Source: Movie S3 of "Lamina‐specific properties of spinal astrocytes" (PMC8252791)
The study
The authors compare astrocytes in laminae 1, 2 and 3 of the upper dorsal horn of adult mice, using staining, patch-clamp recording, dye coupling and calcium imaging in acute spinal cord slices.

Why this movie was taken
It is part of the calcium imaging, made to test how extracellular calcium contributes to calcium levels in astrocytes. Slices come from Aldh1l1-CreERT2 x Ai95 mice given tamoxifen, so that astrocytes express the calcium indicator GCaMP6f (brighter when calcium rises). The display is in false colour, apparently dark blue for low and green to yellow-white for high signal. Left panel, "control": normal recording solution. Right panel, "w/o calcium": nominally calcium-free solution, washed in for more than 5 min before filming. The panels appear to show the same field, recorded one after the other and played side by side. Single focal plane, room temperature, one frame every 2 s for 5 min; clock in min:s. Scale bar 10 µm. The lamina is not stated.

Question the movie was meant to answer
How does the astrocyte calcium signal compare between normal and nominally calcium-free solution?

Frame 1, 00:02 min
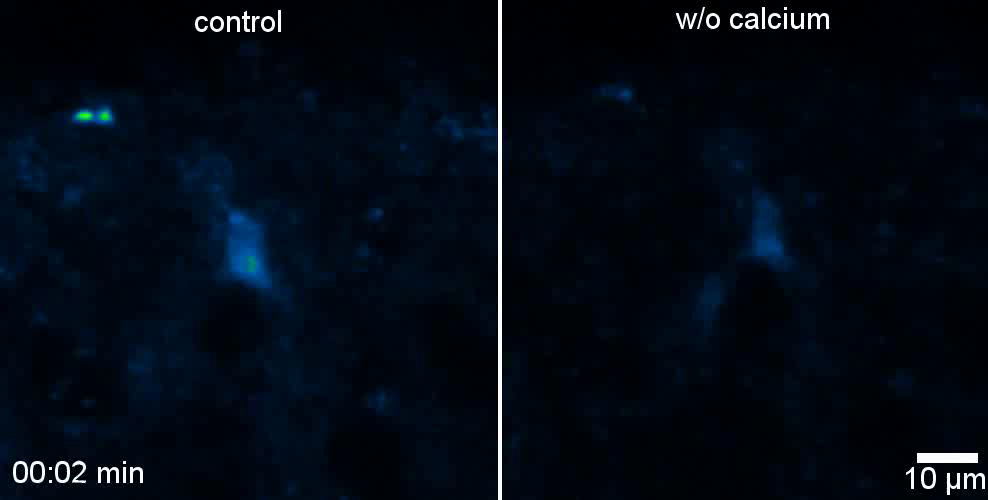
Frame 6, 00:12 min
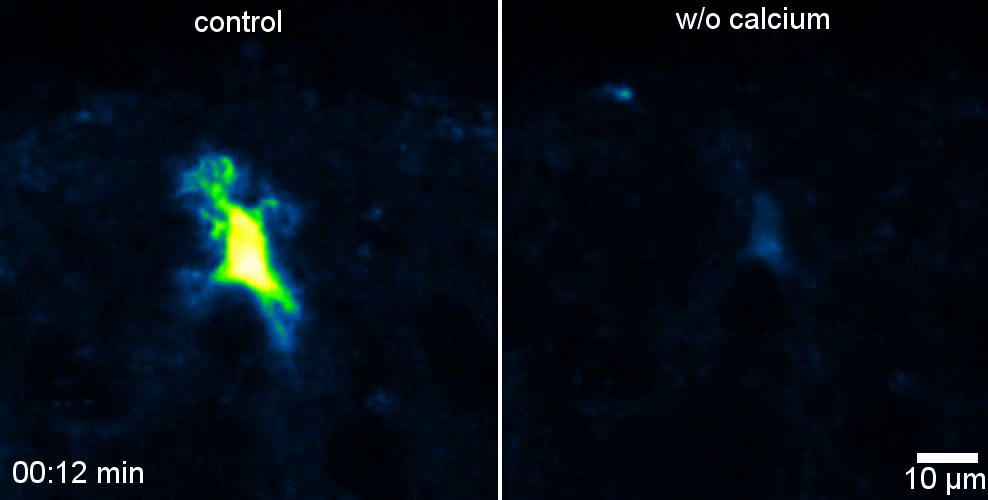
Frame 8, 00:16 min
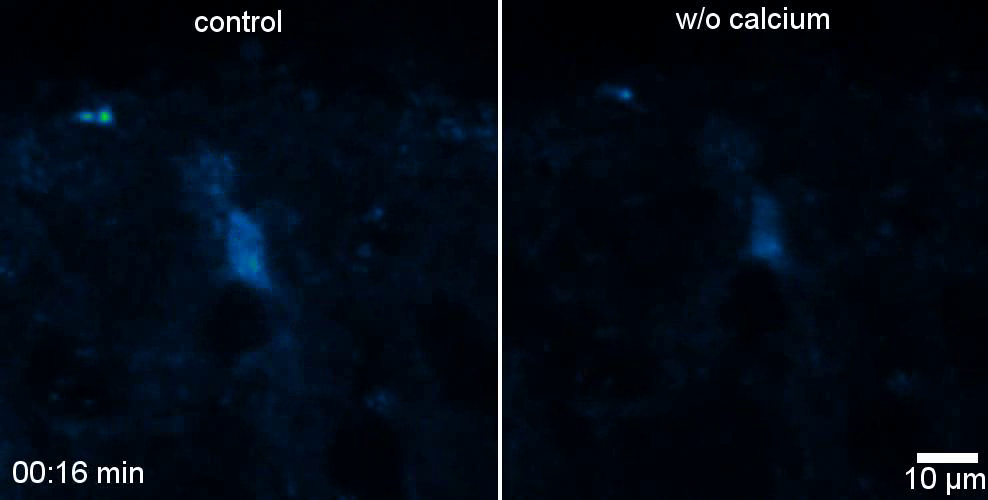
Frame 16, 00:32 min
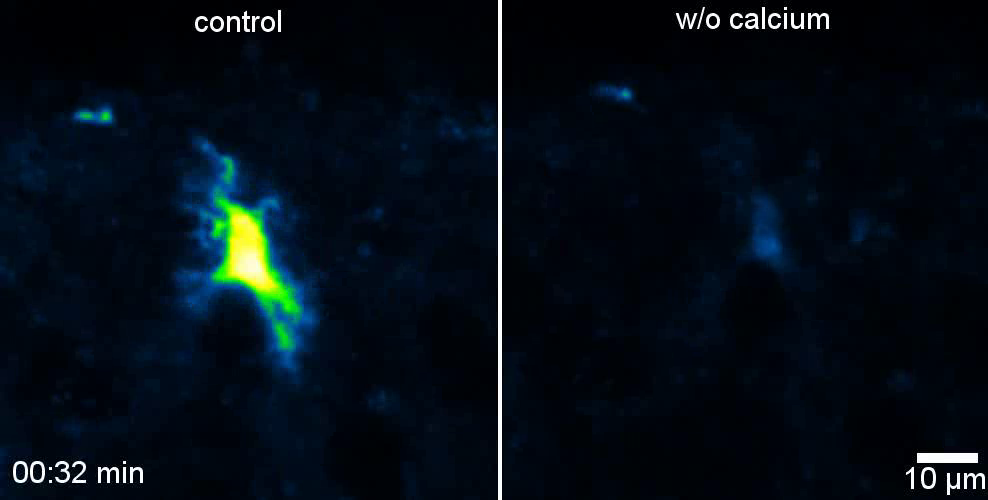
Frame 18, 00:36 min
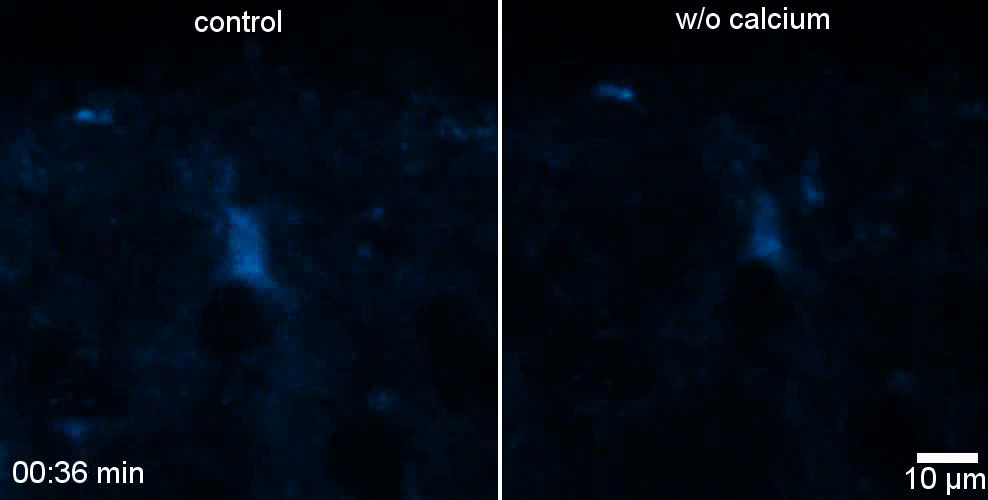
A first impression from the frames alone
The map of local release sites seems to survive calcium removal, while the link from local to whole-cell firing is lost. Seen: without calcium the few local rises appear where the control cell has its own repeating sites. They are a strip beside the gap (00:02), a short branch leaving the pole (01:32-01:34), a pole hotspot (02:58), the far-end tuft (03:34 and again 03:50) and a flank spot (04:08). None spreads to the whole cell, while control fires about sixteen times. Inference: external calcium may be needed less to start release at these sites than to connect them into a regenerative event, for example through store filling or calcium sensitisation of IP3 receptors. That is more specific than 'signalling is reduced'. Caveats: the sites were matched by eye across a field shifted by a few micrometres, there are few events, and it is one cell.

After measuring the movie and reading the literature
Small local calcium flickers outlast whole-cell flashes
In the one spinal cord astrocyte filmed, leaving calcium out of the bath went with loss of all 16 whole-cell calcium flashes while small, weaker flickers remained in patches of the cell; the movie does not show that these are the same special sites as before.

This is one cell, filmed once in each solution without washout, and the tests of mechanism (chelation, store block, calcium return) cannot be run on the movie. The site-map claim was tested and not supported, though with limited power.

The first reader proposed that an astrocyte without bath calcium keeps its map of local release sites but loses the step that joins them into a whole-cell flash.

The local rises are real. After alignment (r = 0.92), all five named sites show clear transients, and the strip fires four times rather than once. None becomes global: the control cell made 16 somatic surges and the calcium-free cell none; its active area never passed 16% of the cell, against 84% in control.

The "same sites" claim is weaker. The 36 calcium-free process events favour control-active pixels over uniform placement, but not over places equally bright and equally far from the soma (0.205 against 0.205). Two strong control sites are silent and two patches fire only without calcium. Control halves also fail this test in most settings; simulated power is 0.79 for 36 independent events but 0.39 for the 14 sites. A conserved map is neither shown nor excluded.

"Link lost" is also unproven. In control, process activity 2, 4 or 6 s before a surge is not measurably raised (14-17 surges), so at one frame per 2 s there is no visible link to lose. Soma rises stay out of the processes in 5 of 6 calcium-free cases, but also in 2 of 3 control rises of like size. Local events are four times rarer, smaller and weaker, and baseline is down over 40%, although the background fell equally.

One result speaks against simple rate reduction: it would leave about four surges, and none has probability 0.02. Weaker events or a raised surge threshold must contribute; which, and why, is untested. Store filling and IP3 receptor sensitisation remain inference.

The paper's text reports only lower baseline; Fig. 7e, apparently this cell, plots smaller transients persisting without calcium. The nearest paper opened, King et al., describes store-dependent spontaneous transients without extracellular calcium in brain slices; Lines et al. describe local activity that stays local below a spatial threshold. What is left as new is one spinal example with surge counts. S1 and S2 are not calcium imaging, so repetition is untestable.

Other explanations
1) Conserved site map with lost regenerative coupling (first reader). For: coarse map correlation 0.34-0.50; repeats at strip, tuft and pole; zero surges is fewer than lower event rate predicts (p = 0.02). Against: no excess over matched placement, two strong sites silent, two new patches, no measurable local precursor of surges in control, and control soma rises of like size also stay confined (2 of 3). About 0.15 as a specific mechanism.
2) Visibility explains the apparent map match. For: baseline brightness correlates with the calcium-free map (0.44-0.58) at least as well as control local activity does (0.34-0.50); matching removes the overlap. Against: the matched test has limited power, and calcium-free first-half events recur at second-half sites in some settings (p 0.003-0.06; reverse p about 0.2), so real site preference within that recording is possible. About 0.6 for the map match; compatible with the main explanation.
3) Focus change, run-down or bleaching. Against: structural match and no drift; the paper reports stable rates over time in normal solution (Fig. 7g). For: background also dropped 43%, surges already shrink through control (2.3 to about 1.4), no washout. About 0.15.
4) Indicator non-linearity at low calcium hides or shrinks small events. Plausible, untested; unlikely alone to hide surges of 2 dF/F.
5) Residual calcium entry in nominally calcium-free solution. Untested, not excluded.

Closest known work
Nearest: PMC7068654 (King 2020, passages opened): spontaneous astrocyte transients persist in acute brain slices without extracellular calcium and are called store dependent. Same: persistence, slices, GCaMP. Left as new: a single spinal dorsal horn example, with a count of surges (16 against 0) and a site comparison that is inconclusive.
PMC11649242 (Lines 2024, passages opened): local activity becomes a whole-cell surge above about 23% of domains, and needs IP3R2. Same: sparse activity stays local. Differs: evoked, in vivo cortex, no calcium removal.
PMC8547100 (passages opened): thapsigargin blocks spontaneous transients in organotypic spinal astrocytes; no calcium removal in the passages read.
PMC3893197 (passages opened): thapsigargin cuts astrocyte oscillation rate to 34% in striatum.
PMC8533159 (review, passages opened): extracellular influx contributes to microdomain events.
PMC8215280 (review, keyword passages) and PMC13384605 (passages): no matching data seen.

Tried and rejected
Noise from frame differences: compression freezes blocks, giving more negative than positive detections without calcium. Uniform placement null: p = 0.0004 but confounded by brightness and distance from soma. Published spatial threshold as the explanation: active fraction is below it, but control surges show no measurable precursor at 2 s sampling. Large focus shift: unlikely. Lower event rate alone: leaves about 4 surges expected.

